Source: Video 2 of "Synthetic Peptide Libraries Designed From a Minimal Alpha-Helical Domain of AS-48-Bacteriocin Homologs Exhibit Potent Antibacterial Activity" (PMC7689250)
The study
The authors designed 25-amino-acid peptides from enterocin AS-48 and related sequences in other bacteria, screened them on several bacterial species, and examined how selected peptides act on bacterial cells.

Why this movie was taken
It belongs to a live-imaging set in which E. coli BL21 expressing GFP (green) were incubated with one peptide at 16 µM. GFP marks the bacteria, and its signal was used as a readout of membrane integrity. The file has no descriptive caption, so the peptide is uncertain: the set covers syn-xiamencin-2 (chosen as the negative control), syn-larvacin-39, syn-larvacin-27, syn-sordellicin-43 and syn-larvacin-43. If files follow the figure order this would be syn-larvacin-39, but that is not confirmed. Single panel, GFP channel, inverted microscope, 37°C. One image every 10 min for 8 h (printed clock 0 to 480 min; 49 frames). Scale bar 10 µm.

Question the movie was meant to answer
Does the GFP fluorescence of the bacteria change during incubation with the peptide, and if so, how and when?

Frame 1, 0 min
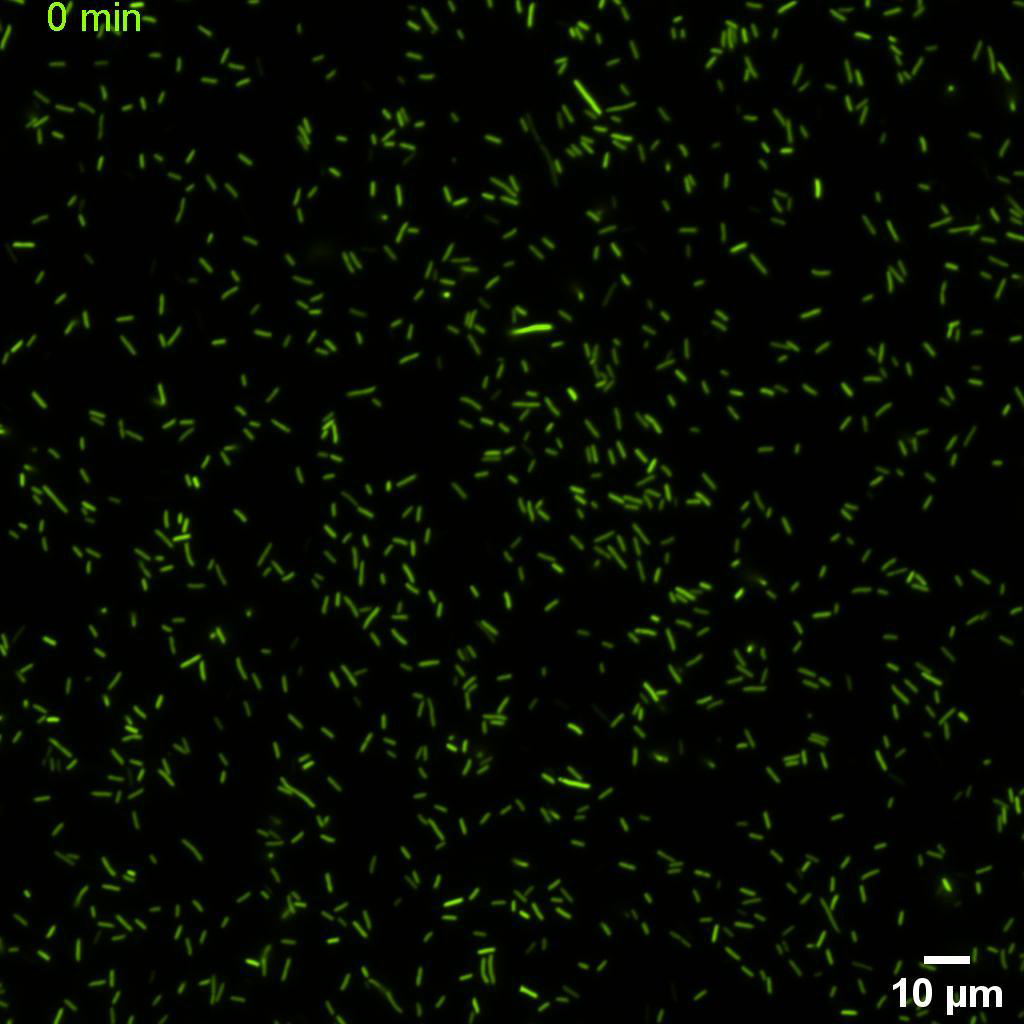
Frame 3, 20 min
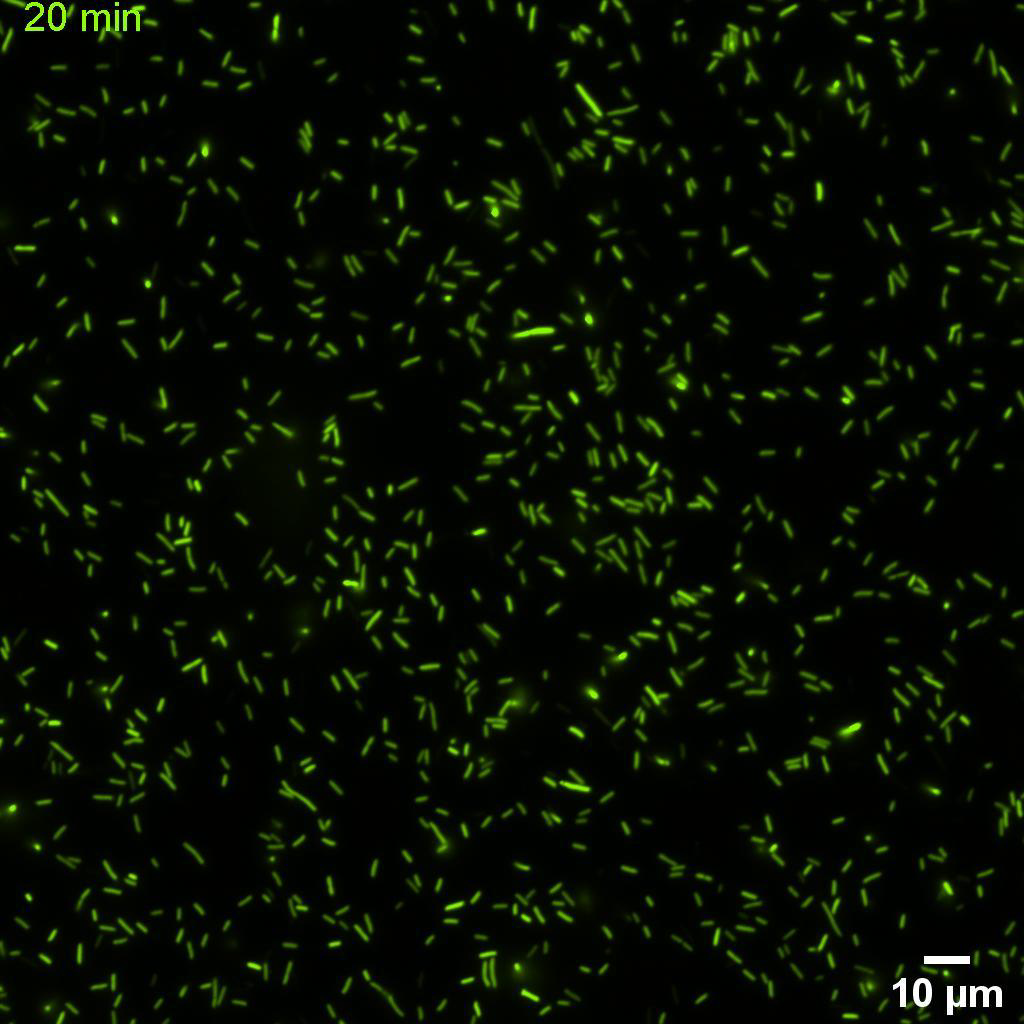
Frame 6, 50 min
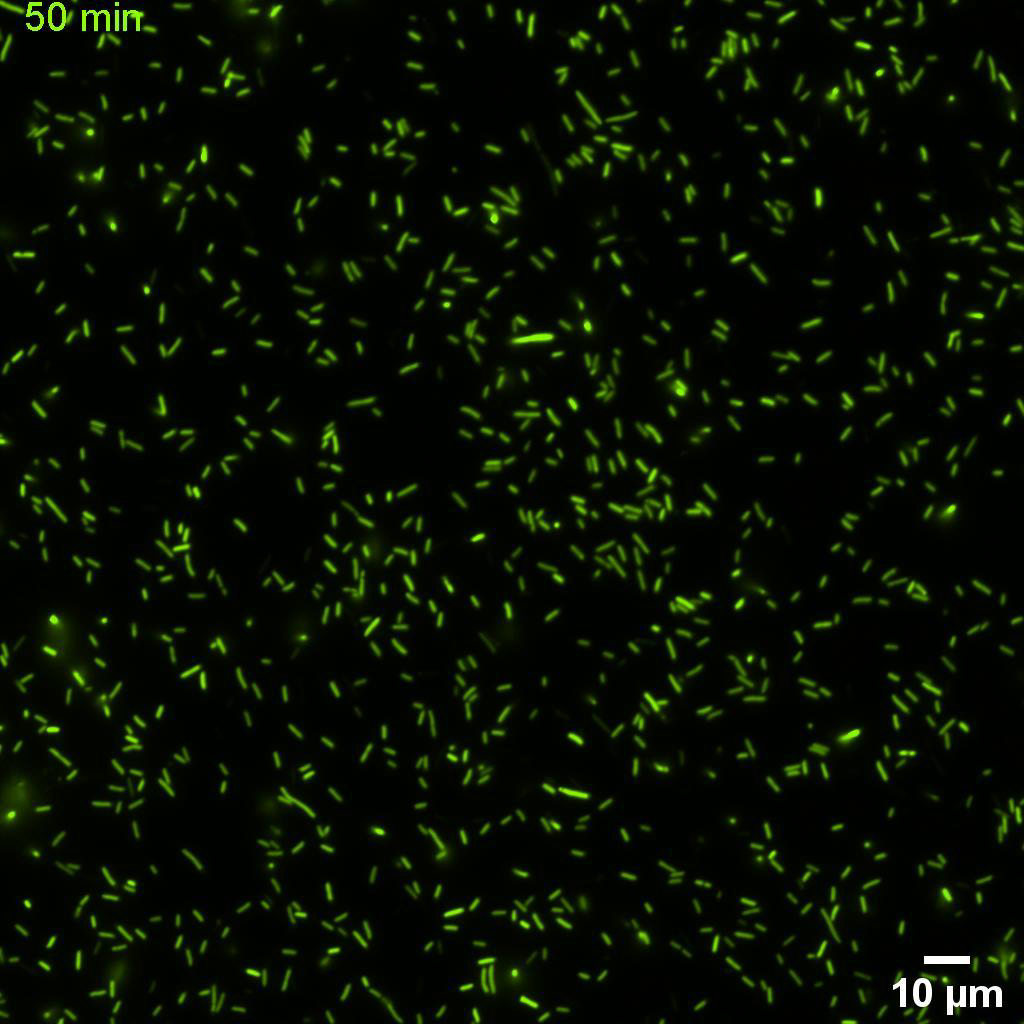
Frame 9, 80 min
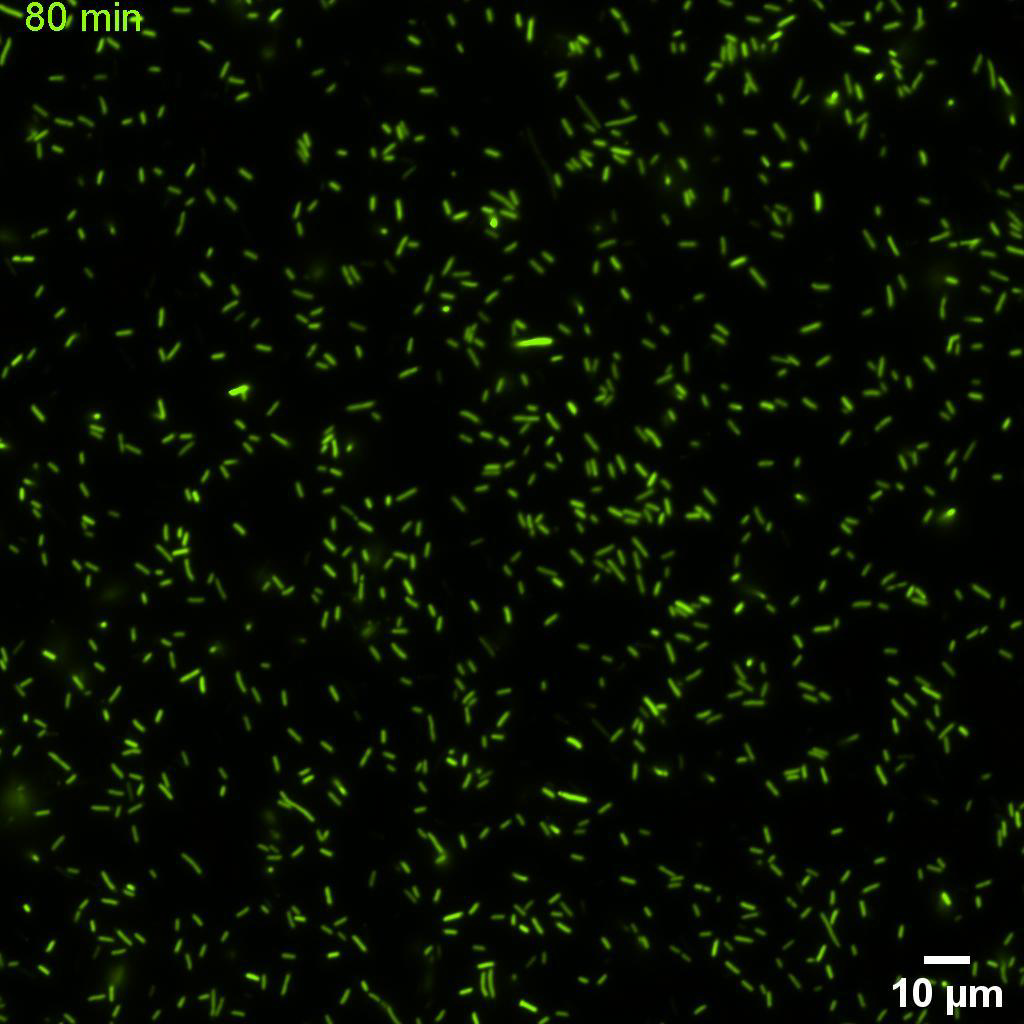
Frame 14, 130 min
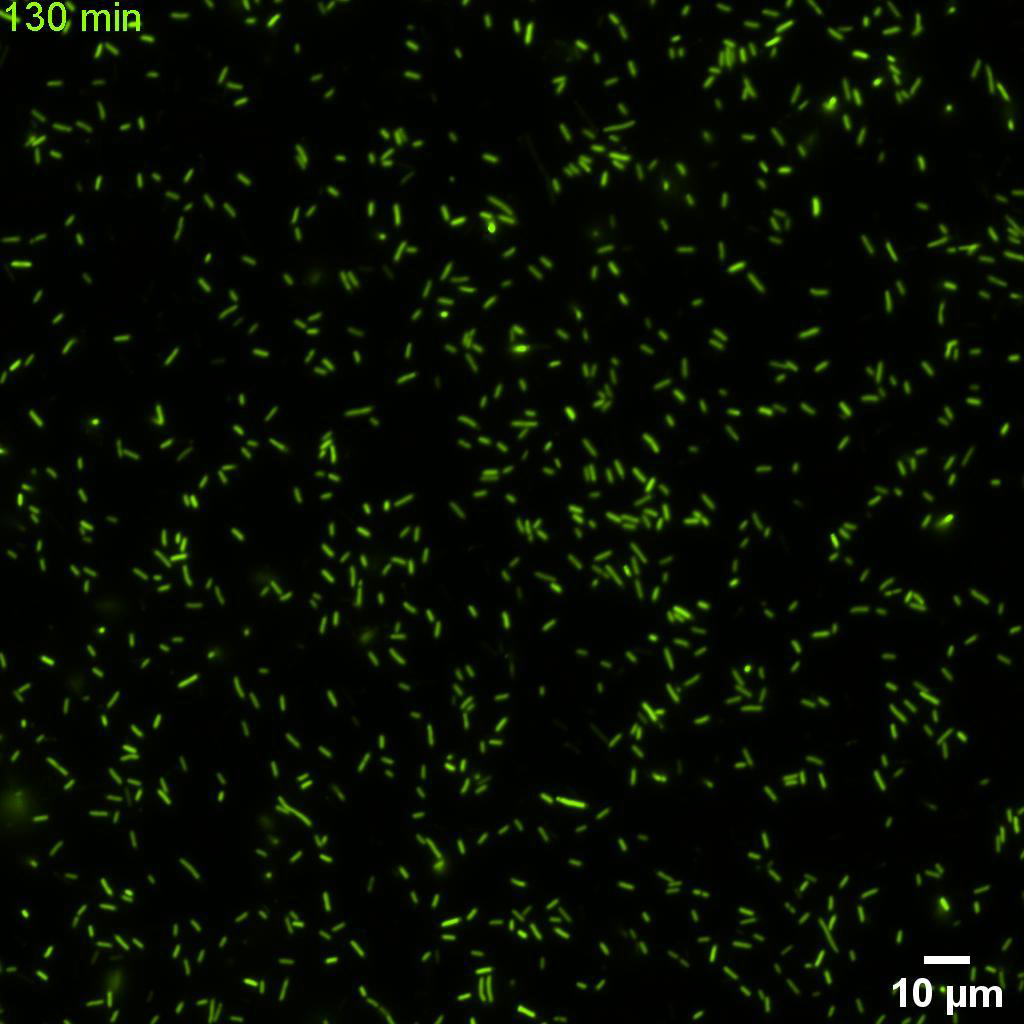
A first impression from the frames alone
Cytoplasm shortens inside a fixed-length envelope for hours, then residual GFP refills the old length when the cell fails. Seen and measured in the notes: the GFP-filled body of this filament goes from about 7 to under 6 µm while staying bright to 460 min. By 470 min it drops to about 30% of its signal, the residual GFP again spans about 7 µm, and one tip becomes brighter than before. Established knowledge: GFP made in the cytoplasm normally stays inside the inner membrane. Inference: the inner membrane had drawn away from a pole and then ruptured, while the wall and outer membrane still held part of the GFP. That order (inner membrane open, outer envelope still retaining protein) is not in the background, and the whole-field drop in GFP would hide it. This is one cell, and its remnant was followed for only two frames.

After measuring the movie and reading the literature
Shrunken glow refills the old outline at death
In one long E. coli cell under an antibacterial peptide, the glowing interior pulls back from one end over hours while staying bright, and when the cell suddenly loses most of its glow the remainder again spans the full early length; 7 of 28 measurable dying cells in this movie, this one included, shorten first and then leave a remnant at least as long as they were early on.

Some things could not be tested: there is no membrane marker, no untreated movie and only one image per 10 min. What follows establishes an event, not its mechanism or cause.

A bright, long E. coli cell shortens for nearly eight hours without losing its glow, then fails suddenly, and its remnant has about the first length. GFP-filled length goes from 6.7 to 5.2 um while total signal falls about 9% from frame 6. In the next interval two thirds of the signal is lost and the rest spans 6.5-6.7 um. The retreat is mostly at the right pole. That pole's signal then rises from 33 to 58 and lies next to the brightest part of the remnant. The median of 380 tracked cells did not change then, and artificial dimming plus compression does not lengthen cells.

It is not one cell, but not a rule. Of 225 abrupt losses in isolated rods, 28 left a measurable remnant. Twelve were longer than the parent and ten shorter; the median change was nil. Seven of the 28, the filament included, first shortened and then left a remnant at least as long as early on. All seven slightly exceed the early length, and five remnants are faint. Only two shortened strongly, and both failed in the same interval. In the other movies the count is 0 of 58. Clipping excuses much of Video 3 but not most of Video 4, where 22 of 28 parents were unsaturated. The behaviour may belong to this peptide or this recording.

The best explanation is plasmolysis-like retraction from a pole inside an envelope of fixed length, then loss of the inner-membrane barrier with some GFP retained. The first reader's order, inner membrane open and outer envelope still holding protein, is plausible but not shown: the protoplast may have swelled back as it leaked, and the overshoot fits that well. Tilting is less likely, though a softened right edge and a widening body keep it alive. Most failing cells keep only about 5% of their signal, so retention is not usual.

The paper reports only whole-field loss of GFP, called leakage. Figure 5D appears to be this movie, making the peptide probably syn-sordellicin-43; Figure 6 has no propidium data for it, and the supplement is a sequence table. Polar plasmolysis spaces, and inner-membrane opening with GFP retained, are already described with periplasmic GFP (PMC8880245). What is left as new is the slow course and the outward return of cytoplasmic GFP in a minority of cells in one movie: a new case of a known kind.

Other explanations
1) Re-expansion (about 25%): on losing its ion barrier the shrunken protoplast swells back to the wall and leaks; the remaining GFP may still lie inside the inner membrane. It predicts the same images at this spacing. The overshoot beyond the early length suits swelling at least as well as refilling of a fixed outline.
2) Tilt (about 12%): a pole lifts off the glass, projects shorter and softer, and falls flat at death. For: soft right edge, wider body, movement at frames 34-37, survivors widening. Against: 5.22 of about 6.6 um needs roughly 38 degrees, raising the pole several um, which should blur it far more; seven cells would have to fall flat just as they lose GFP.
3) Polar GFP aggregate left behind (about 5% as the whole account): could give a bright end, but not the lengthened body or the rise of the tip signal from 33 to 58.
4) Focus step at 47-48 (<2%): against, 380 cells. 
5) Overlapping cell (<2%): none seen. 
6) Dimness or compression bias in the length (<2%): tested, a check. 
The remaining share is for unlisted causes. 
Separate question, cause: peptide, hours in peptide/PBS, or light. Open, no untreated movie.

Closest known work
Nearest: PMC8880245 (opened), E. coli with periplasmic GFP under defensin AvBD103b: endcaps of the cytoplasmic membrane collapse while the outer membrane keeps its shape (polar plasmolysis spaces), then an abrupt step opens both membranes with partial GFP loss. It also describes a copolymer that opens the cytoplasmic membrane to GFP while the outer membrane keeps GFP in for 50 min. Same: polar retraction in a fixed outline and inner-membrane opening with protein retained. Different: GFP starts in the periplasm and moves inward; bubbles last under 3 min; seconds resolution. Left as new here: cytoplasmic GFP, retraction over hours, return of residual GFP to at least the early length, in 7 of 28 remnants of one movie.
PMC5509375 (opened): LL-37; cell length shrinks with outer- then cytoplasmic-membrane permeabilisation; no refill in the passages read.
PMC4570785 (opened): beta-defensin-2 and plasmolysis in E. coli, biochemical.
PMC11774018 (opened by keyword): LL37 on non-growing cells; cites Schink et al. 2024 on plasmolysis in starving bacteria, which may bear on cells in PBS but was not available.
Seen only in search results: PMC6338858, PMC11292251, PMC10865782.

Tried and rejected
Focus change, overlapping cell, dimness/compression bias: rejected. 'One-cell event': rejected, 7 of 28. 'General rule': rejected (median change 0.01 um over 28; 10 shorter; 0 of 58 in the other movies). 'Vacated pole is always the bright one': not kept as a firm claim, because the two measures are linked and many asymmetries are near zero. The second bright filament (y~340, x~531) did not repeat the sequence: it constricted, the right part went dark by frame 14 and the left by frame 15, leaving a near-invisible ghost and a spot; its kymograph line in a check was misplaced, so only the image strip is used. One remnant longer than its parent had not shortened first (4.80/4.80/5.38), one had grown (3.87/4.33/4.90), two had changed by 0.05 um or less before failure, and one did not regain its early length (3.61/2.62/2.83). The first screen included touching cells and two false remnants of 6-7 um. Checks gave no result.

